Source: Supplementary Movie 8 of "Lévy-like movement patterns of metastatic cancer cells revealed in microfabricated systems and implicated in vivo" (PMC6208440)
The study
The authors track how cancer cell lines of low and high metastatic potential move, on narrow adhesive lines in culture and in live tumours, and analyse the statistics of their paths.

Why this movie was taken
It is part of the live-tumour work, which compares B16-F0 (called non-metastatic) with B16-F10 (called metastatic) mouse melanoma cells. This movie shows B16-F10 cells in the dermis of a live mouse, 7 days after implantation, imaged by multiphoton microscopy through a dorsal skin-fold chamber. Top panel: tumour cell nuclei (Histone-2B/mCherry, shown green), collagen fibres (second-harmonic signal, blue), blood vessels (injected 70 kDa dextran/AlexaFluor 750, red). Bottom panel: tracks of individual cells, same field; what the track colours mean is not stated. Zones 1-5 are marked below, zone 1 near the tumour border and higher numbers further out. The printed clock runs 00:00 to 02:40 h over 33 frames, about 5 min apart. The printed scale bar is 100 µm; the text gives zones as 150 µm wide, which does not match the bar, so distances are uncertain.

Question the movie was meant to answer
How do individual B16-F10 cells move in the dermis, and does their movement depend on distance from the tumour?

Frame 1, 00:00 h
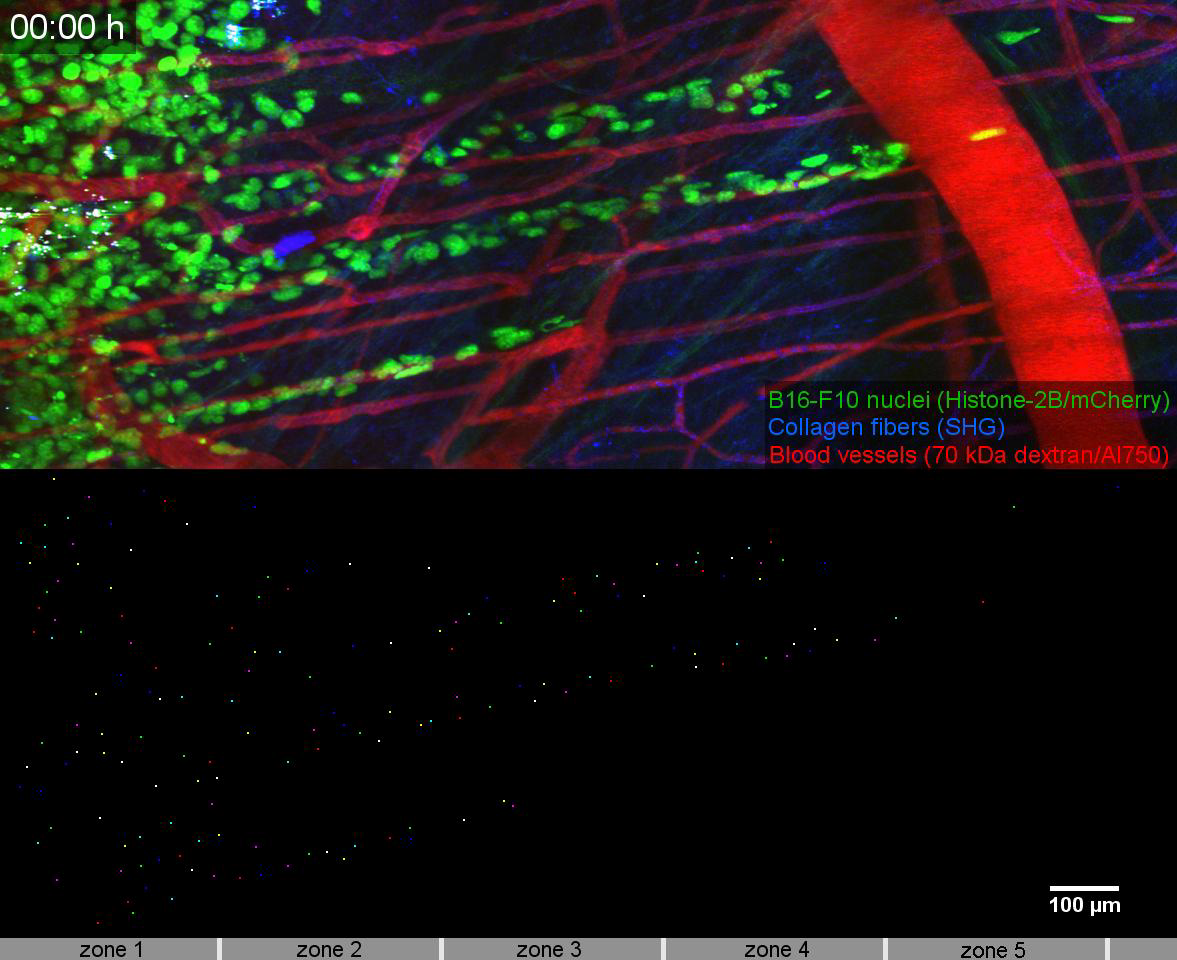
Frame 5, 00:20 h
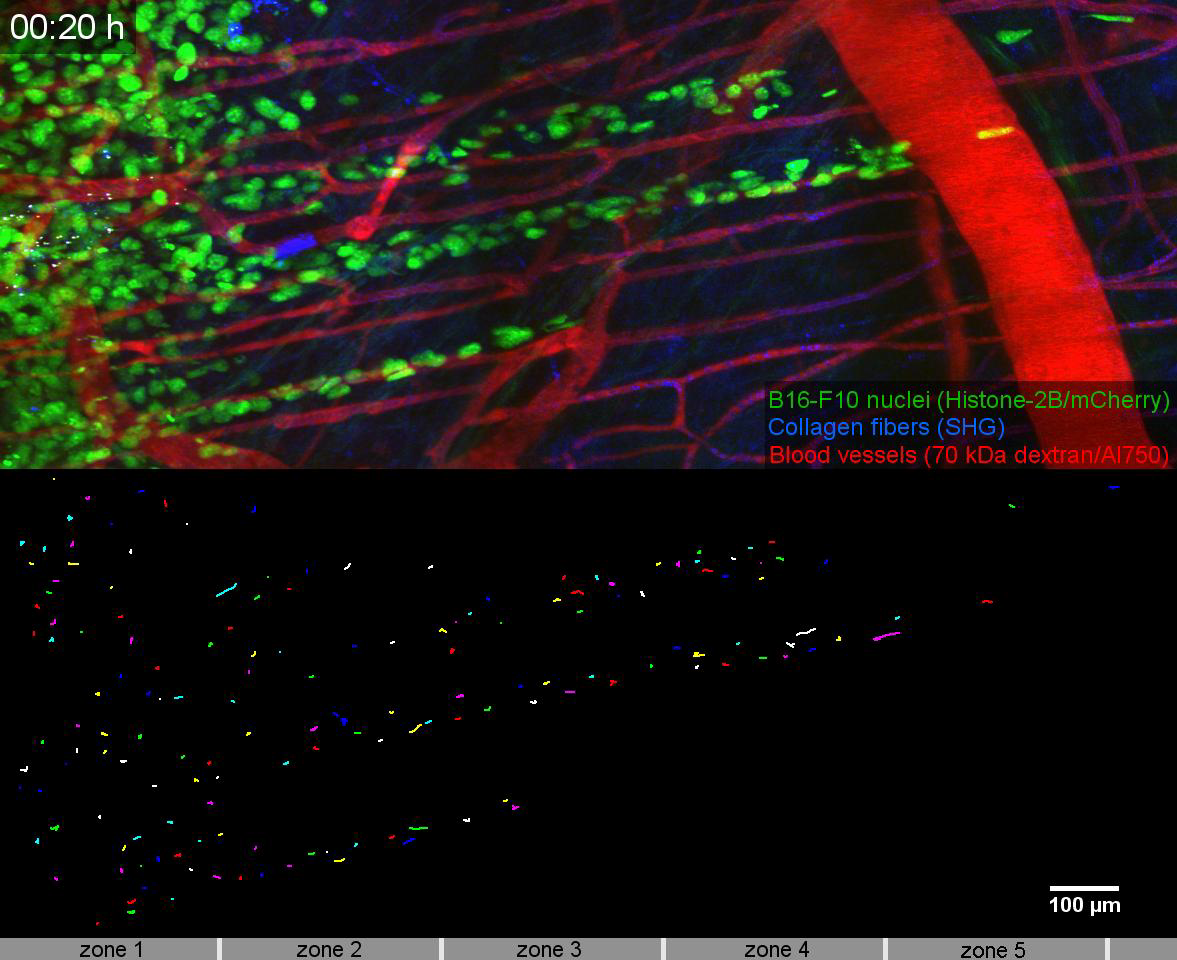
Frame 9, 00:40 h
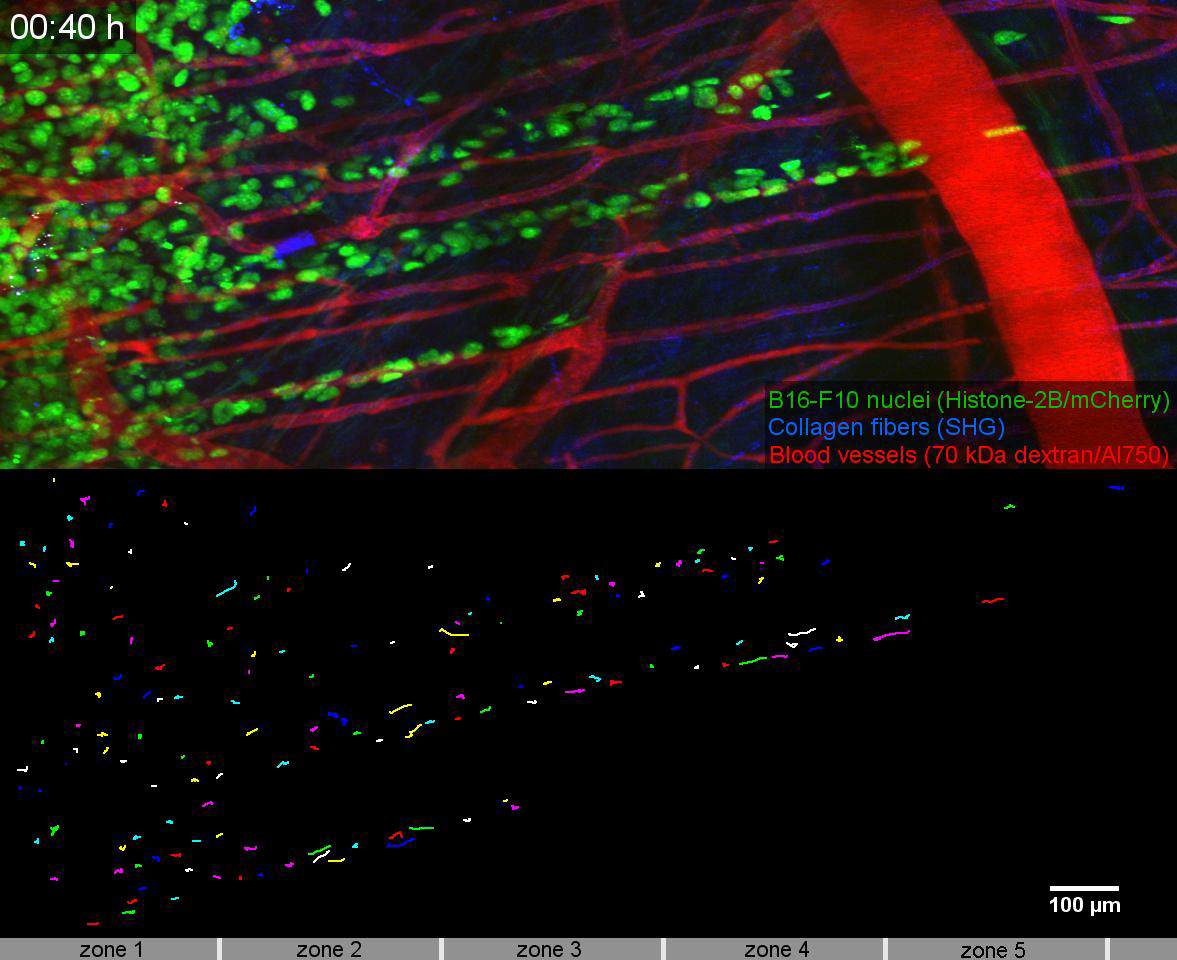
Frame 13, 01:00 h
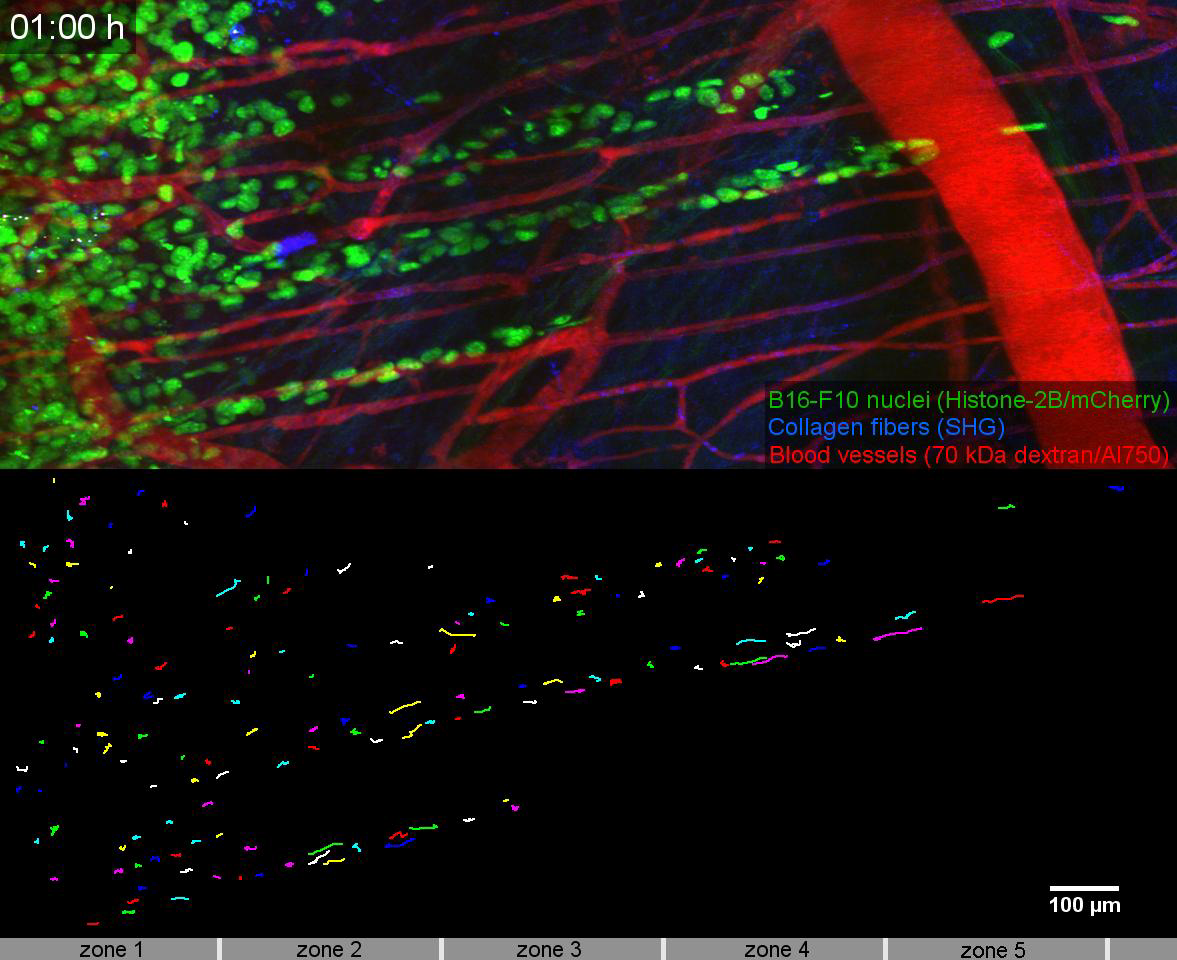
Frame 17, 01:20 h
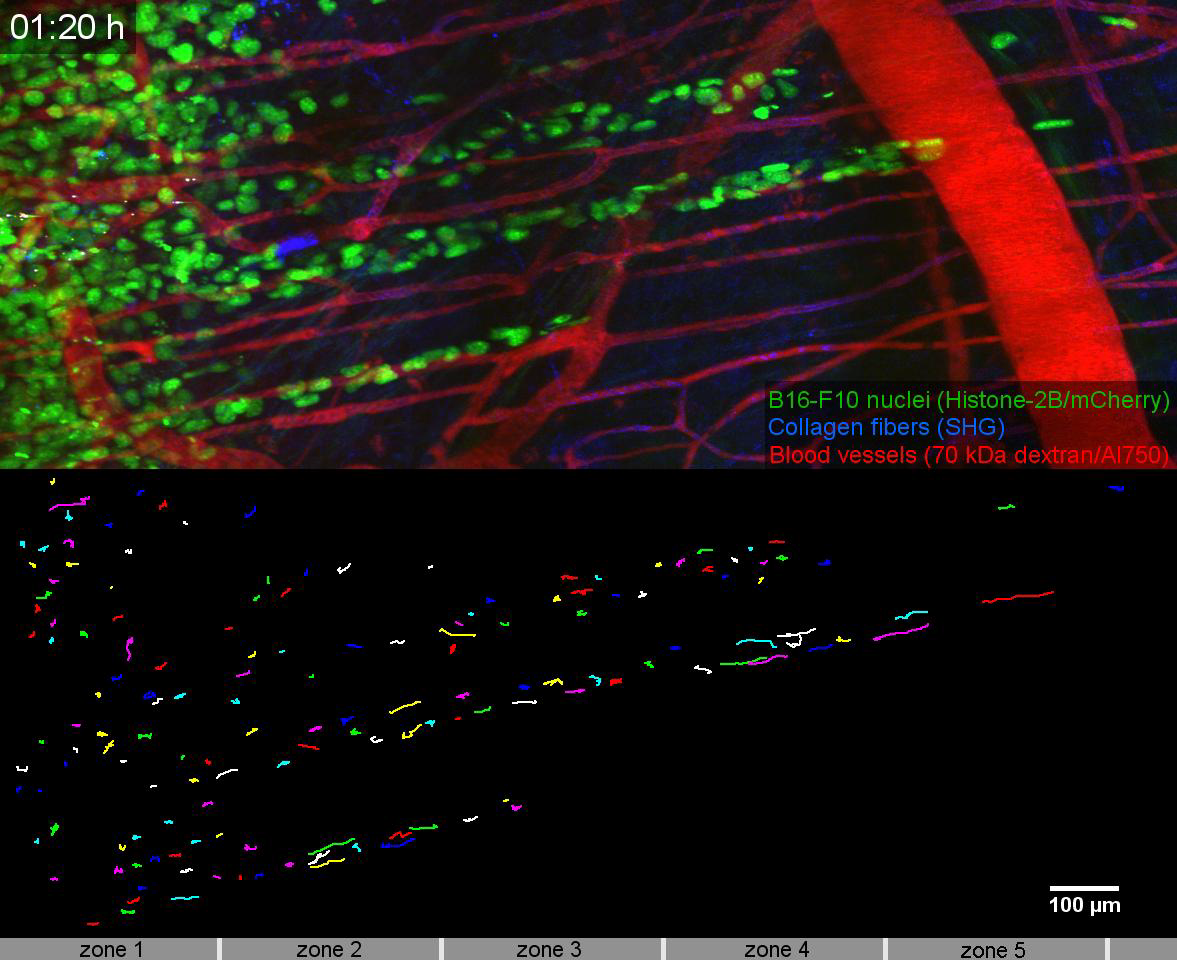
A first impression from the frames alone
One cell and two followers cross a large vessel on almost the same line, with transient nuclear stretching at its far margin. Seen: the pioneer nucleus cuts obliquely across the dextran outline, lengthens at the far margin (about 01:00), shortens once clear (about 01:20) and continues straight. Two adjoining nuclei then creep to just past mid-vessel along nearly the same path. Established: nuclei deform in tight tissue gaps and recover afterwards. Inference: a low-resistance sheath or adventitial plane exists over or under the wall, either already there or widened by the pioneer. The pioneer's nucleus stays bright against blood, which would absorb some light, so above the vessel is more likely than below.

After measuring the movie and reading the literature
Tip cell's nucleus stretches leaving a large vessel
In one live mouse tumour, the nucleus of one escaped melanoma cell lengthened by about a quarter and sped up about threefold as it passed the far edge of a large blood vessel, while two neighbours moved part-way over the vessel on nearly the same line; what caused this, and whether they share a gap in the vessel wall, is untested.

What decides the cause could not be tested: the movie is flattened, no depth stack or wall label is available, and one cell in one movie passes the far edge of the vessel.

A tip cell of the metastatic B16-F10 line has left its strand and lies over a large dermal vessel. The first reader saw its nucleus stretch at the far edge, recover, and two neighbours follow. The stretch is measurable in this one cell. The nucleus is about 40 px long on the vessel, 51 px at 01:00 and 43 px at 01:20; it narrows while its area is roughly kept, and peak length comes when its centre sits on the edge. Drift is under a pixel. Speed also triples, from 2.1 to 6.1 px per frame, then drops to 2.6. The front quickens first, the rear last. Among 43 tracked blobs the next fastest reached half that speed.

Much speaks against a special role for the vessel. The pioneer was already 70% across at the start, and the followers' leading edge ends 58% across, so 0 of 3 crossings are seen whole. Entering at the near edge, one follower lengthens, the other shortens, and neither speeds up. The pioneer's nucleus lengthens again, to 47-48 px, away from this vessel. Length changes of this size are common in the field, including a nucleus that becomes a dumbbell. Length and speed go together in the pioneer (r about 0.6), so a fast run that happened to meet the edge would look much the same.

The shared line is real: the followers come within about half a nuclear width of the pioneer's extrapolated path. But the path runs parallel to the capillaries on both sides and to the strand, so tissue grain alone explains it. Pioneer and followers are equally slow on the vessel. A special sheath, its widening by the pioneer, and position above the wall are inferences.

In the B16-F0 movie three nuclei also overlie a large vessel but none advances; that repeats the overlap and cannot test the edge.

The paper shows this cell in Figs 3b and 4b and calls such cells ballistic tip cells; I found no mention of stretch or burst. Nuclear deformation with a speed peak is known from pores in vitro (PMC6627020). What is left is a single in vivo example of a known kind.

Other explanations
1. Forward stretch of a nucleus during a fast run that happens to coincide with the margin (about 30%). For: length and speed of the pioneer correlate (r about 0.6 on the clean trace); changes of this size occur elsewhere; later re-lengthening at ordinary speed, as the front nears another vessel. Against: peak length falls at the margin and the burst has no equal in the field. One crossing cannot separate this from the best reading.
2. A low-resistance sheath or adventitial plane, pre-existing or opened by the pioneer (about 10%). For: followers converge toward the pioneer line. Against: the strand was already aimed there; pioneer and followers are equally slow on the vessel (2.1 and 1.8 px/frame), so no sign that the way became easier.
3. Cells in the lumen (about 2%). Against: slow, straight, oblique passage across a perfused vessel and into tissue; no dip in dextran signal at the nucleus (237 vs 222 in a ring), though a projection could hide a dip.
4. Projection, motion between slices or segmentation artefact (about 3%). Frame 27 is doubled and frames 20 and 29 irregular, but the stretch is smooth over eight frames and threshold-independent.
Above or below: brightness is 172 on the vessel, 145 at the margin, about 165 after. This weakly favours above but does not settle it.

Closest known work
Nearest opened: PMC6627020. HT1080 nuclei deform in collagen pores and microdevices and show up to sixfold speed peaks on recoil. Same: deformation and a speed peak with rear release. Differs: in vitro, defined pores, acceleration with rounding; here one cell in vivo at a vessel edge, with acceleration starting during lengthening. That single in vivo example is all that is left as new.
PMC9110550 (opened): nuclear shape change and widening of linear collagen tracks; cites in vivo widening of perimuscular tracks. No vessel crossing.
PMC6041265 (opened): a melanoma cell glides slowly on the outer surface of a zebrafish vein. Movement along, not across, the vessel.
PMC4822155 and PMC9594150 (abstracts only): tumour spread along outer vessel surfaces.
Not opened: Weigelin et al. 2012, IntraVital, reference 7 of the supplement, same model; my searches did not find it. It could already show such crossings.

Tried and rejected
Wall indentation by followers: the near margin recedes by up to 23 px, but most at the top of the field, not at the crossing. Green-channel registration failed by locking onto the moving nucleus; red-channel registration used. The pioneer trace in a check jumps to a follower at frames 29-33, so its r = 0.36 is discarded; the clean trace gives about 0.6, which favours rival 1. B16-F0 vessel nuclei merged under thresholding; local peaks resolved them. A faint green band parallel to the vessel lies about 20-25 px beyond the margin and the front reaches it at about peak length, so wall and band cannot be separated as the cause. Near-margin follower shapes use a higher threshold and adjoining nuclei, so they are less certain.

